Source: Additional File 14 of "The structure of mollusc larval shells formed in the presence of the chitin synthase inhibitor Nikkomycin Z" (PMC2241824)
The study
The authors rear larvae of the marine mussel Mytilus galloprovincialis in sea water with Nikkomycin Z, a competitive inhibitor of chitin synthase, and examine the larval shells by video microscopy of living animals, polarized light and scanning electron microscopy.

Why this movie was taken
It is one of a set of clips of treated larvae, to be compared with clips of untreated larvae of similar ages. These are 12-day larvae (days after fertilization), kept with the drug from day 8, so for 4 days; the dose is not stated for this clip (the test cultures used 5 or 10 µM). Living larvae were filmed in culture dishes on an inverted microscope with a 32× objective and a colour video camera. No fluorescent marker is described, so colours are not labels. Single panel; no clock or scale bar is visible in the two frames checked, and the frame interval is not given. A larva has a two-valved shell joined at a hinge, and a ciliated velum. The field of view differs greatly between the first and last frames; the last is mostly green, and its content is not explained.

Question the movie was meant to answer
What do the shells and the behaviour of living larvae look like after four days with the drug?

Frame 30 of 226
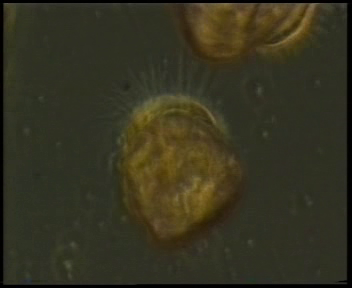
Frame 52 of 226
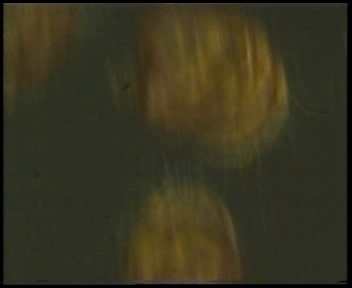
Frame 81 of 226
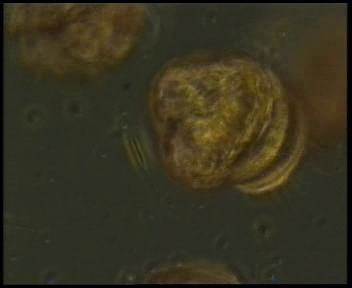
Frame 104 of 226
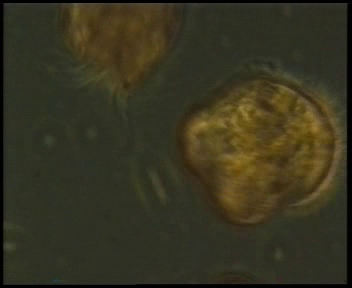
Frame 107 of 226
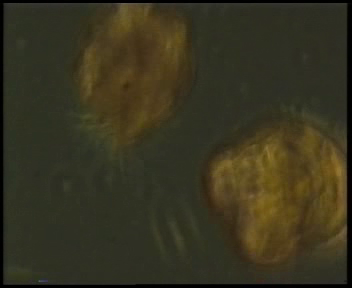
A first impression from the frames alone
The step in the stacked bands stays on one flank, suggesting mismatched or sheared valves. Seen: the bands stick out past the main body with a sharp step on one flank (frames 65-84, 161-192; hinted in frame 13) and merge smoothly on the other. Looking toward the velum, the step stays on the same side while the larva rotates by more than a right angle. The notes treat the step as a passing view and do not report this fixed handedness. Inference: the asymmetry belongs to the body or to a constant resting tilt. One valve may be twisted about the hinge, or shorter than the other, exposing the second valve edge and velar folds on one side. Chitin loss in the hinge or ligament could allow such slippage, but normal gaping in a tilted larva could look similar.

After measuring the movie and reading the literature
One-sided shell step is real but ordinary
One drug-treated mussel larva keeps a step in its shell outline on the same flank as it turns, but an untreated larva shows a similar one-sided step, and the paper already shows this larva and reports uneven valves in treated larvae.

First, what could not be tested. The larva never shows its other face, the far valve is hidden, and the hinge is never seen squarely. So whether its valves are sheared, unequal or merely tilted is not settled by this movie.

What is seen: one ridged larva has a step on one flank where its stacked front bands meet the wider body, and the step keeps its side as the larva turns. The right concavity, looking toward the velum, was the deeper in 74 of 78 frames with one mask and 77 of 78 with another. These are overlapping frames of one animal. The step sits 75-84 degrees from the dorsal notch while the notch swings about 140 degrees. It is about 8-12 pixels deep, against 2-5 on the other flank. Frames 128-133 fell outside the count; at frame 132 the two flanks are nearly equal, though at 129 the right is still deeper.

A fixed side means less than was inferred. A larva lying with one valve uppermost and turning in the image plane must keep any front-back feature on one side, and a normal veliger has such a front and back.

The controls weaken a drug reading. In the untreated 8-day movie one straight-hinged larva shows two stacked rims and the velum, sharply notched on one flank and smooth on the other (S7, frames 173-185). Similar stacks occur in both treated movies opened, S13 and S15, and not clearly in untreated S6 and S8. That is 2 of 2 treated and 1 of 3 untreated movies, judged by eye, too few to compare rates.

In the main larva the stack is wide and pushed sideways at frames 61-78 and 175-192 but rounder at 97-101 and 132, as changing tilt or gape would give. Against my reading, step depth hardly changes, and is deepest (11.6 px) at frames 90-103. Tilt alone does not explain that; a bulging shoulder beside the indented hinge, or unequal valves, must contribute.

The paper reports unequal valves with rims that do not fit, and shows one case by electron microscopy. It prints this larva, at about frames 155-164, in the inset of Fig. 5c to illustrate the curved hinge. Concave hinges with protruding mantle are also known in mussel larvae at low pH (PMC6304040).

I commit, for this larva only, to an oblique gaping view on a deformed shell (about 60%), then unequal valves (22%), undersized shell (9%) and shear (8%). The observation holds; its cause is untested, and mismatched valves under this drug are already reported.

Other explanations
1. Valves of unequal size, exposing the larger valve's rim (about 22%). For: constant step depth; the paper shows it by SEM in another, 5-day, larva (Fig. 4b) and names valve asymmetry as a main effect. Against: similar one-sided stack in an untreated larva. Untested: both valve outlines.
2. Valves sheared or twisted about a weak hinge (about 8%). For: constant step depth; poorly formed hinge teeth in other treated larvae (Fig. 9). Against: spread of the stack changes with posture; no shear in the passages read. Untested: hinge view.
3. Shell too small, so permanently exposed velum/mantle forms the outer bands (about 9%, may coexist). For: Fig. 4a and S13 caption. Against: several bands have a sharp refractile edge like a shell rim.
4. Segmentation or focus artefact (<1%). Two thresholds agree on side, and the step is plain by eye.

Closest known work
Nearest: PMC2241824 (source; opened, passages and figures): unequal valves and misfitting rims in treated larvae, and this very larva in Fig. 5c. Left as new: only that in one larva the step keeps its side and its angle to the notch through about 140 degrees of turning, a detail that any front-back asymmetric body would give.
PMC6304040 (opened, passages): M. galloprovincialis larvae at low pH scored as concave 'abnormal hinge', 'protruding mantle', or both; at stable low pH 60-70% of larvae with a hinge abnormality also had a protruding mantle. Differs: acidification, day 3, no one-flank analysis.
PMC5396886 (opened, passages): irregular hinges and deformed shell edges in Laternula larvae at low pH. Differs: species, stressor, fixed larvae.
PMC6705186 (not opened; abstract opening only): chitin synthase homologue in oyster larvae under acidification.

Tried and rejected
A first red-minus-blue mask failed at frames 54-84 (body partly lost); replaced by a normalised colour mask, in which the notch is weak in some frames. Frames with merged neighbours or edge contact were dropped by an area limit; this removed 128-133, where the step looks smallest, so the 74/78 and 77/78 counts are biased toward clear views. Ray profiles of the bands depended too much on posture and focus to assign lines to left valve, right valve or velum. Side was not scored across larvae, because which valve faces up is unknown.

